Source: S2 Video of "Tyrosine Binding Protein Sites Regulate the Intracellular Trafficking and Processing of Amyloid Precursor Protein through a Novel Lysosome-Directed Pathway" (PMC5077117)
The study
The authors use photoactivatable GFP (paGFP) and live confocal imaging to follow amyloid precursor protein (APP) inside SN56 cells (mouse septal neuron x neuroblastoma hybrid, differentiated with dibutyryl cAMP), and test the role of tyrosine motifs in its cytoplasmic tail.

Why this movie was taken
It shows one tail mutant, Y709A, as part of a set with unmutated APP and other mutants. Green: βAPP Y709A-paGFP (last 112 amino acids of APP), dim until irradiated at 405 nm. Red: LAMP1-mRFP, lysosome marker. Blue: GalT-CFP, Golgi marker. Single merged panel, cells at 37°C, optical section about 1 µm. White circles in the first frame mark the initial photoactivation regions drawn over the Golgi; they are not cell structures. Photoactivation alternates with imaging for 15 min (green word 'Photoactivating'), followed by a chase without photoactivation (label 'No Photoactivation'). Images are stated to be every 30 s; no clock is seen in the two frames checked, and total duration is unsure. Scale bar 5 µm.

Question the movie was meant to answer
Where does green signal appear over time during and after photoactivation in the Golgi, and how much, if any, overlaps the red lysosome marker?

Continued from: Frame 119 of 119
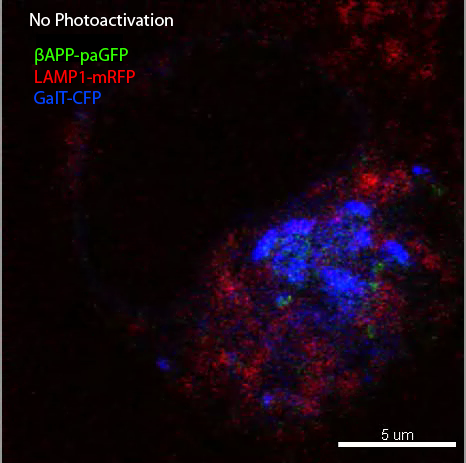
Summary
The cell sorts APP at the trans-Golgi network into carriers for the plasma membrane, endosomes or lysosomes, with adaptors reading tail signals that may include Tyr709. Local photoactivation makes the Golgi's APP visible. Times assume 30 s per frame and are approximate.

At 0 min almost no APP is visible beside the GalT-marked ribbon. By 0.5 min mutant APP fills the targeted Golgi, and by 10 min compact bodies surround it, mostly with little LAMP1. An untargeted far GalT arm gains APP slowly. Between frames 20 and 23 the section moves to another depth and exposes a different, APP-poor GalT band. Activation has ended by frame 35 (about 17 min by frame count, 15 min as stated).

During the chase, APP bodies group, separate and touch lysosomes near the upper Golgi. The GalT rim of the upper fold returns while the APP-poor band fades, probably as the section drifts back. One APP body is seen inside this fold by 31 min and has dispersed by 44 min. By 59 min GalT is strong, but only about a quarter of the APP signal present early in the chase remains, as a faint mesh and a few specks. Gradual export probably contributes to this loss, along with paGFP bleaching, focus changes or degradation.

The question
The movie answers partly. During activation, APP appears in the Golgi (from frame 2), then in surrounding bodies (frames 17–22). During the chase it stays in Golgi elements and mobile bodies (frames 36–62), and little is left by frame 119.

Overlap with LAMP1 is small: across the cell it is about what shifted images give by chance at the end of activation. Individual contacts last from one image to a few minutes: a speck at a distant cluster (frames 19–22), the nuclear-side pair (frames 31–36), a spot on a LAMP1 body below the Golgi (frames 55–61) and upper-site bodies (frames 60–62 and 71). Most lysosomes never gain clear APP, so lasting accumulation is not seen.

This does not rule out delivery. Earlier work in SN56 cells found about 35% of unmutated βAPP in LAMP1 compartments after 15 min, and its signal there was nearly gone within an hour (PMC4237969), so arrivals can be erased. In the companion movie of unmutated APP, overlap measured the same way is also near chance at the end of activation and rises above it only late, when little APP is left; that cell keeps about 5% of its early-chase signal. Signal also falls to under a tenth in the Y743A movie, whose legend reports no lysosomal traffic, so signal loss alone does not measure delivery. One cell per condition, with shifting focus, cannot show what Y709A changes.

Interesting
First, the far GalT arm gains APP steadily without being an original target, from near background at frame 4 to about half its area at frame 22, and keeps it to frame 45, while the band exposed at frame 23 stays APP-poor. APP may spread along connected ribbon, or arrive in carriers; the jump at frame 22 coincides with the focal shift. I am fairly sure of the slow gain, less of its cause. Activating APP at one end and bleaching GalT, with three-dimensional imaging, would test connectivity.

Second, small GalT elements repeatedly lie against APP bodies outside the main ribbon (frames 31–41 and 114–119). They could be Golgi fragments carrying APP or carriers with escaped GalT. Confidence is moderate for proximity and low for shared membrane. Fast volumetric imaging or correlative electron microscopy, with a second Golgi marker, could decide.

Third, diffuse APP inside the upper fold condenses into a bright body (frames 54–62), persists past frame 73, then stretches and disperses by frame 88. This may be a temporary sorting domain, but the section was drifting onto the fold as it appeared, so it may only have come into view. Volumetric imaging with a trans-Golgi network marker and labelled adaptors would test this.

